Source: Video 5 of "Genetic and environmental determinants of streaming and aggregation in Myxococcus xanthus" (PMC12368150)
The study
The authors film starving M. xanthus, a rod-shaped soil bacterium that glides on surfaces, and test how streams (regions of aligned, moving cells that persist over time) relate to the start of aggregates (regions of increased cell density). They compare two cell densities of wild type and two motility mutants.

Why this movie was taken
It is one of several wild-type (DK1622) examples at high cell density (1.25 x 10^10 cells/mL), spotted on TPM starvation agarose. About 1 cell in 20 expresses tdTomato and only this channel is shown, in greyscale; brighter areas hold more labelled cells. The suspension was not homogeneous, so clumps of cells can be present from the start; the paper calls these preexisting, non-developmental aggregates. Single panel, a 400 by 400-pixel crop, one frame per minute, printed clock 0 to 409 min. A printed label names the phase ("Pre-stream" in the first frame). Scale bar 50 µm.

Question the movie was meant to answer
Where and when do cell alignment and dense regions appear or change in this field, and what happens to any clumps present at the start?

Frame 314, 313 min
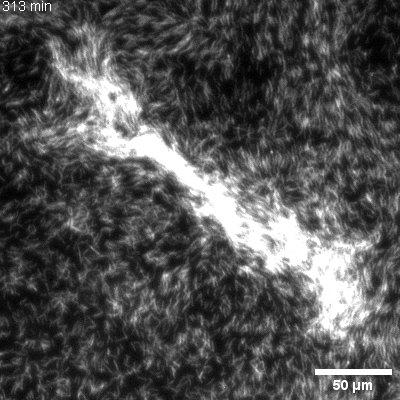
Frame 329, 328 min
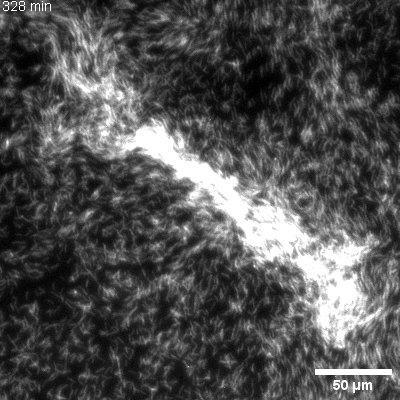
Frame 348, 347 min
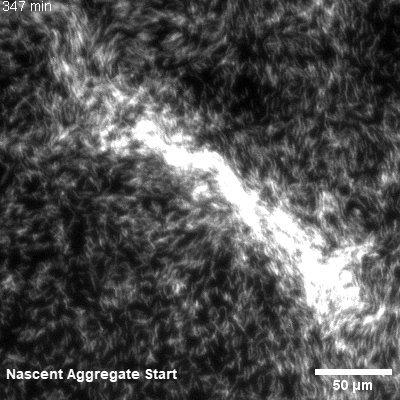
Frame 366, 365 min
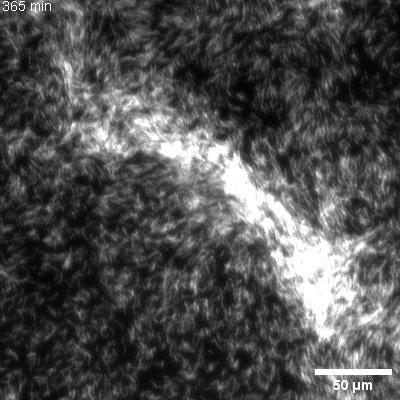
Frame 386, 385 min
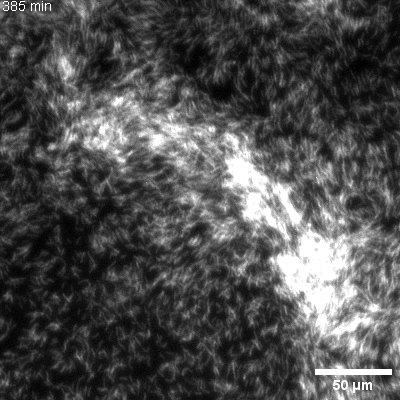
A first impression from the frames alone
Dispersal passes along the chain in order, from one end. The frames show the uppermost clump opening into a mesh by about 303-328 min, the second clump's end at about 347-365 min, the bend at about 362-385 min, and the lane itself fraying by 397-409 min. The largest clump lasts longest. Clumps dissolving independently according to size would not necessarily go in spatial order, and the smallest clump (the third) was not first. Inference: dispersal may be triggered by losing a neighbour, because the free end no longer receives shuttling cells, or a signal or reversal-state change may travel along the body. Chance order among only four clumps is also possible.

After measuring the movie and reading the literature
Joined clumps thin at the top first
In one movie, a row of bacterial clumps that had joined into one lane lost its bright top end first and then its upper middle, while much of the lower half stayed bright; one movie cannot show whether anything passed along the row, and clumps in other fields loosened at about the same time.

Two tests that the idea needs could not be run: following cells across the boundary, and finding a second chain. Everything below rests on one chain of four clumps.

The clumps join into a lane by about 150-200 min. Along that lane the top stretch fades at 312-316 min and the upper middle at 352-372, while most of the lower half is still dense at 402-406. So the reader saw something real. The order also holds just below the saturation ceiling, at 210, but breaks down at 190, and one stretch near the bottom fades with the middle.

For the clumps themselves the answer depends on the measure. Counting the bright area in each clump's territory, lane included, gives the reported order. Smaller windows tie the first two clumps, at 302 or 309 min. Fixed original sites give the reverse order, because the lane slides away from them. Near saturation the largest clump halves with the first two. The smallest clump opens first at its own site. Loss along the lane falls into two blocks better than one steady front, though those blocks were picked after looking.

Other fields weaken the idea that loss is handed from neighbour to neighbour. Across five movies 11 of 16 bright objects halve at 298-352 min; five do not. One clump that stands alone in its crop, in movie 4 and evidently from the same time-lapse, halves near 330 min; that is a single case, and neighbours outside the crop are unknown. A published study notes that aggregates can disperse without neighbours.

The simplest reading is loosening in a shared time window plus contraction of the lane onto its lower half. Fig. 3I marks the nascent aggregate mid-lane, in a stretch that stays dense, and later shows two round bodies at right and lower right. The paper already reports redistribution from preexisting clumps into a new aggregate; I did not find the order or timing in what I read.

Cause is untested. Top loss is firm, but the gain below may be largely background subtraction and de-clipping, and my flow measure could not resolve direction. Size does not explain the order in this movie (rho 0.32, n=4). The phase panels do not clearly show the chain, so labelled signal may differ from total density. Supplementary figure images were not viewed. I score it low: a real, small pattern within a redistribution already reported.

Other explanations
1. Loss of a neighbour triggers dispersal. Test needed: a second chain, or cutting a link; cannot be run. For: territory order 1, 2, 3, 4; middle goes 40-60 min after top. Against: clumps 1 and 2 tie in small windows; one isolated clump loosens anyway (n=1, neighbours outside the crop unknown); PMC10654071 states some aggregates disperse without neighbours and cites minimal effect of neighbour proximity. About 14%.
2. Signal or reversal wave along the body. Test needed: reversals each side of the boundary; not measurable here. Against: two blocks, little slope in each. About 4%.
3. Chance order: 2 of 24 for four independent clumps, either direction; these are not independent. About 14%.
4. Clipping: early loss is hidden and near-saturation halving is nearly simultaneous for clumps 1, 2 and 4 (297, 297, 294). Against as the whole cause: order holds at 210 (but not 190), and the top site ends near 78 against 199 at clump 4. About 7%.
5. Labelled cells do not represent total density: one channel, 1:20, chain not clear in Fig. 3I phase. Not testable. About 6%.

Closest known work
Nearest opened: PMC12368150 (source) for the redistribution itself in this field. Next, PMC10654071 (opened, passages): dispersal with weaker reversal bias near smaller aggregates; leaving cells move to neighbouring aggregates; some disperse without neighbours. Differs: separate developmental aggregates, coarsening typically from 10-15 h, no joined chain. PMC8468851 (opened, passages): aggregates grow, shrink, merge and disappear; an imaging method. Left as new: only the measured order and two-block timing of loss along one joined chain. PMC3078403 could not be opened; PMC4166949 not opened, known from citation; PMC7363006 and PMC11496945 seen in search results only.

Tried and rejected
Constant-speed front: a straight line (about 1.3-1.4 um/min) fits worse than two post-hoc steps. Signed one-minute cross-correlation for net flow: the synthetic control responded (asymmetry 0.09 at 50:50, 0.30 at 60:40, 0.98 one-way), but real windows peak at zero shift (0.40-0.88); some showed positive asymmetry (clump 4 +0.21 at 330-360 min, but background also +0.14), so no conclusion. Pure size rule: not established, and my pooled set was incomplete. 'Total signal does not fall', used in my first draft, is withdrawn because background subtraction could create it. Reversal period and run length: not measured.

